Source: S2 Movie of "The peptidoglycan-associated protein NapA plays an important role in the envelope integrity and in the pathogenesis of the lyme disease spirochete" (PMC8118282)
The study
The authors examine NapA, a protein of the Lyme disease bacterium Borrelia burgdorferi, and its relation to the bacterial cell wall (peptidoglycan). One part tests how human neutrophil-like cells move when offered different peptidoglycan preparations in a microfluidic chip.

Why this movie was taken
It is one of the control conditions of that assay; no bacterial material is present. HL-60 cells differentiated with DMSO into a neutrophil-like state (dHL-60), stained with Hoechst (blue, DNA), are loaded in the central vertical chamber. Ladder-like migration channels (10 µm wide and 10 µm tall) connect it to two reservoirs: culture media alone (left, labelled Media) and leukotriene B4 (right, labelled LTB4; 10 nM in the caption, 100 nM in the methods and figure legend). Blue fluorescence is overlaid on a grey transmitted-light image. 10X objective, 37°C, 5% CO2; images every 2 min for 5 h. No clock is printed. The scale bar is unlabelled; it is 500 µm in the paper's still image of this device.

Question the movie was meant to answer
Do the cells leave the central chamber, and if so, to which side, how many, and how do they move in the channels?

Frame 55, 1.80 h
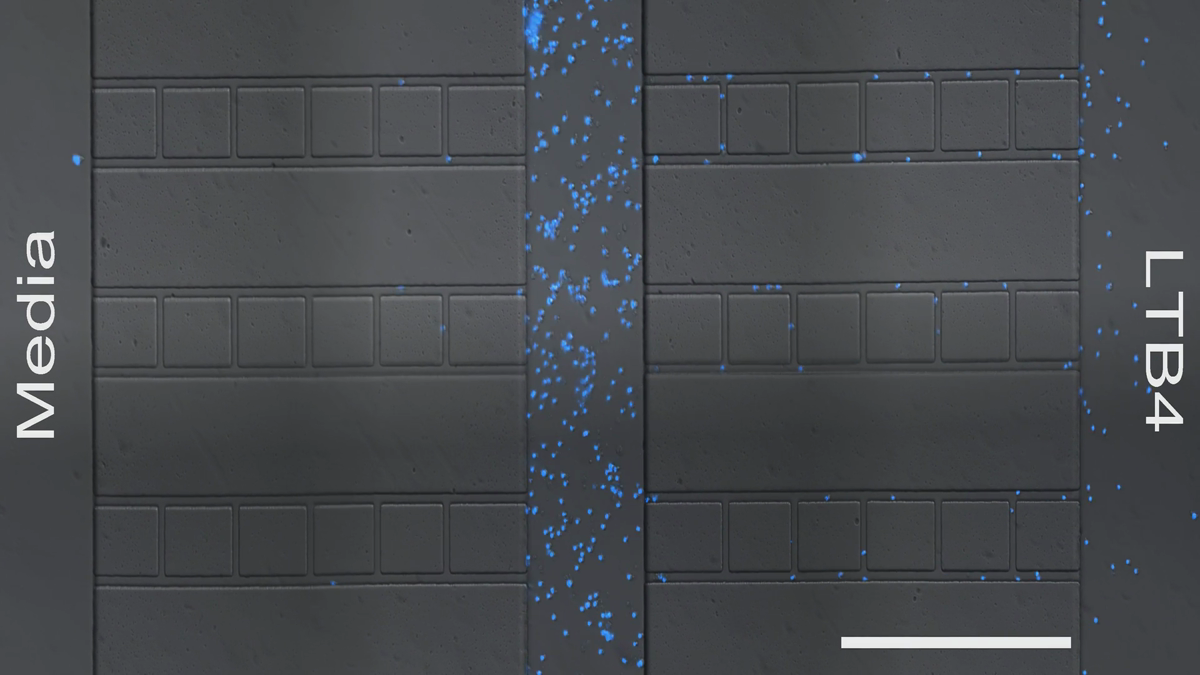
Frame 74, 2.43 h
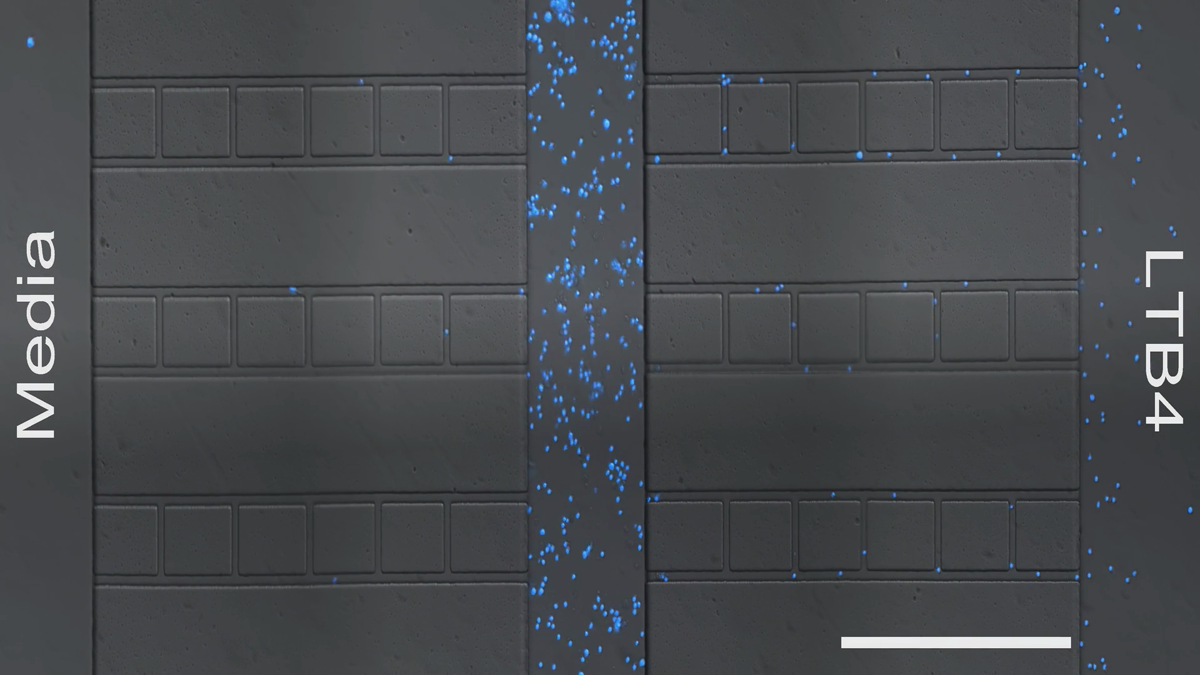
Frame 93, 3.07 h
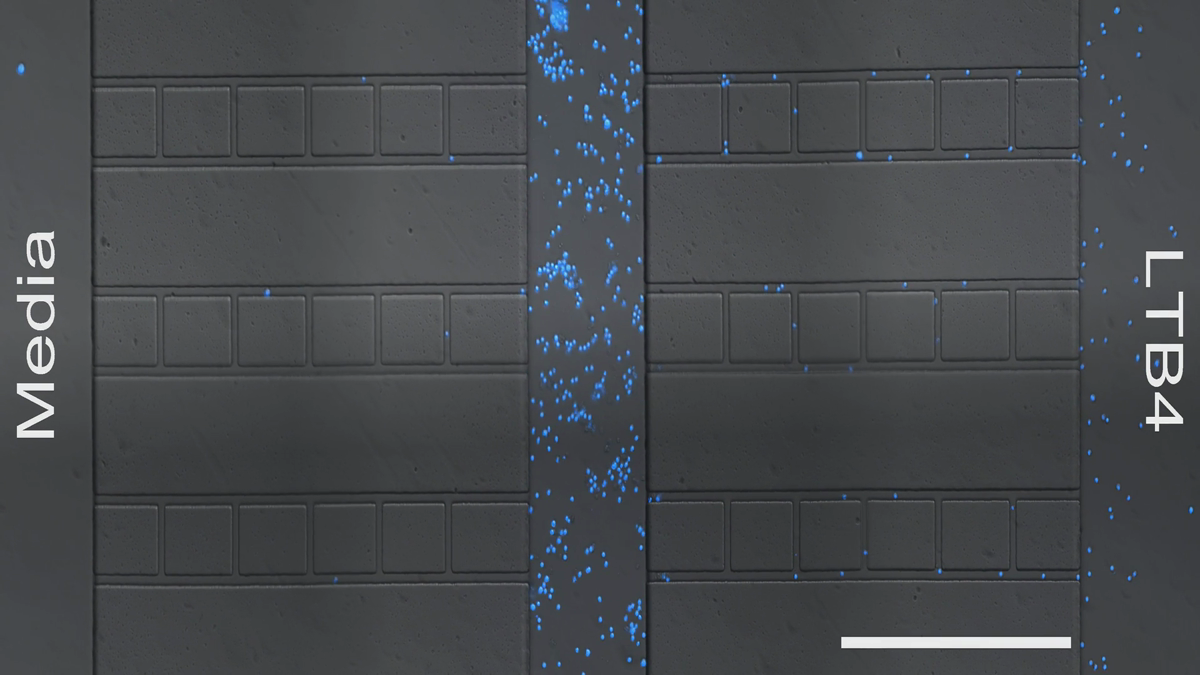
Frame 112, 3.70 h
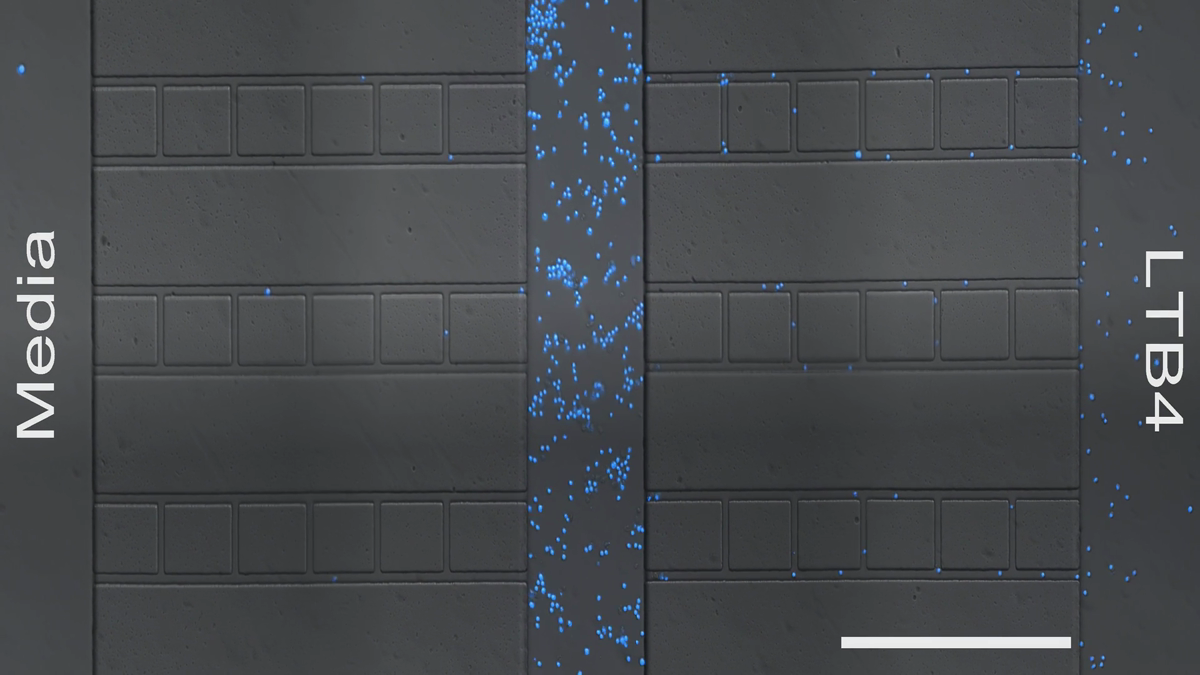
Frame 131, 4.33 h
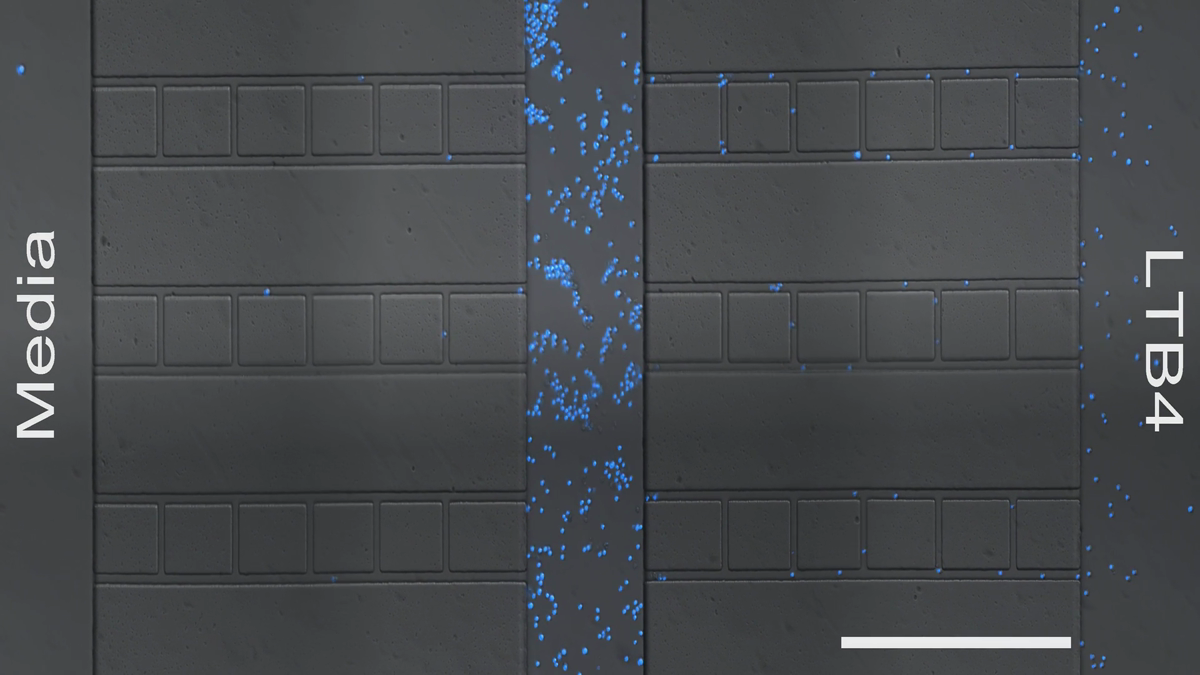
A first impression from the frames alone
Arrest of nearly all migrating cells irrespective of side, with no recovery. Most LTB4-side channel nuclei still move at 1.4 h, about a quarter at 2.4 h and almost none by 3.1 h. The media-side runner and the cell in the media reservoir stop in about the same period, and nothing restarts by 5.00 h. Cells facing different expected LTB4 levels stop together, so a fading gradient or BLT1 desensitisation is unlikely to be the sole cause. The summary records progressive slowing in the fMLP and media-only movies too. Inference: a shared clock such as light dose with Hoechst, nutrient or oxygen limits in the chip, rising adhesion, or ageing of dHL-60 cells. This matters for the assay, because endpoint counts would then reflect a motility window as well as attraction.

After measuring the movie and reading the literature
Neutrophil-like cells stop moving after two hours
In this five-hour migration movie most neutrophil-like cells that left the central chamber lose motility between about 1.5 and 3 hours, and motility also declines, less evenly, in the five other movies opened, including one with no added attractant; the cause is untested.

Untested first: nothing here varies light, delays imaging, renews attractant or reports viability, so why the cells stop cannot be decided.

Neutrophil-like cells should crawl toward leukotriene B4, and in the first hour nearly every nucleus in the LTB4-side channels does, at about 10 µm/min. Most then stop. After correcting drift and overlay jitter, the channel fraction displaced in 10 min falls from 0.90 at 1.0-1.5 h to 0.40 at 2.0-2.5 h and 0.07 at 3.0-3.5 h; reservoir cells fall from 0.99 to 0.07. About 34 of 39 channel nuclei and 37 of 48 reservoir nuclei present at 3.10 h hold the same spot at 5 h, as do all 5 media-side channel nuclei and the single media-reservoir cell.

The first reader's wording is too strong in places. The loss takes over an hour. Central-chamber cells slow from 3.6 to 0.7 µm/min net, but over half still shift beyond 6.5 µm in 10 min late in the movie, whether by crawling or drift. Nine of 110 stilled tracks were later displaced, linking errors included.

Motility also declines in all five other movies opened, one per condition, including the one with media on both sides. So added LTB4 fading away, or cells growing deaf to it, cannot be the general cause, though it may contribute. Clock time outweighs track age in all five movies with visible output. But a single shared clock does not fit everything. Older tracks are stiller at the same clock time, tracks born late in the media movie keep moving to about 4 h, zones differ from 1.6 to 4.3 h, S5 never fully stops, and the few cells in some reservoirs remain mobile.

Candidates for the cause are light on Hoechst-stained cells, imaged every 2 min, and oxygen, nutrients, adhesion or ageing. Nuclear signal drops by about a third in LTB4 and fMLP, which fits several of these. Light slows another cell type, by intensity and not dose, and Hoechst is long suspected.

The paper gives endpoint percentages and whole-track velocities; Fig 6, S3 Fig, S4 Fig and S5 Table plot or define nothing against time. The nearest study opened uses the same chip, but its time curves could not be viewed. LTB4-reservoir nuclei stay near 44-49 per frame after 2.5 h, consistent with a count fixed by the motile window, although cells can leave the field of view. Conditions run alike remain comparable.

Verdict: a real decline in six movies and a useful caution for the assay, with a probably mundane and untested cause.

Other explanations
1. Fading LTB4 or BLT1 desensitisation as sole cause. For: the stop is sharpest in the LTB4 and fMLP movies. Against: decline with no added attractant, and media-side cells stop. About 0.07 as sole cause; a contribution, or desensitisation to LTB4 made by the cells themselves, is untested.
2. Selection (fast cells exit, slow remain). For: LTB4-channel nuclei drop from 59 to about 38 per frame; older tracks are stiller. Against: reservoir cells, which had to migrate there, go from 0.99 to 0.07, and the centre slows. About 0.08 as main cause.
3. Image artefact (frozen frames, registration). Against: frame differences never reach zero, and the 1.50 h v 3.10 h persistence test separates the two states. Registration error did cause false late motion in some movies. Under 0.03.
4. Cell death. For: nuclei look compact in one late crop, nuclear area falls 38 to 26 px. Against: eccentricity flat (0.66 to 0.63), nuclear count not falling. No viability dye: untested, may be how the main explanation acts.
5. Confinement or contact. For: channels stop before the centre; clusters form in the centre. Against: open reservoirs stop at about the same time as channels in LTB4 and fMLP. About 0.07.
6. Light dose v chip time: not separable. In PC3 cells light effects followed intensity, not dose, mild evidence against a dose clock.

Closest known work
Nearest opened: PMC6422936 (passages): same chip, dHL-60, Hoechst, 10x, 5 h at 2.5 min; over 99% viable at loading; gradients in under 15 min; reservoir counts over 5 h in its Fig 3, which could not be viewed and may show a plateau. What is left as new: time-resolved motility loss in both directions and with media alone; the passages read do not mention it.
PMC8718804 (passages opened): strong blue light slows PC3 cells, by intensity and not dose. Same: illumination can slow migration. Differs: cell, wavelength, no Hoechst.
PMC11468280 (passages opened): Hoechst long held toxic or phototoxic in live imaging; 7-28 nM at 20-30 min intervals judged safe. Differs: proliferation, not migration.
Abstracts only: PMC6817740 (bacteria in a microchannel slow to a stop over hours, illumination and walls suspected), PMC9054779 (dHL-60 speed depends on temperature).

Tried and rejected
The media movie's first registration jumped by ladder periods and was replaced by a bounded search. Frame-to-frame speed was rejected as the main measure because jitter gives 1-2 µm/min for still cells. Late bumps in S5 and S6 shrank after aligning on nuclei, but a bump at 3.4 h in media/media remains. A test of centre motility against position in the field (a proxy for uneven light) was run but its output was truncated, so it is not used; S5/S6 ends of checks were also cut off. Searches for a published time- or light-dependent arrest of dHL-60 cells in chips gave none in titles and abstracts.

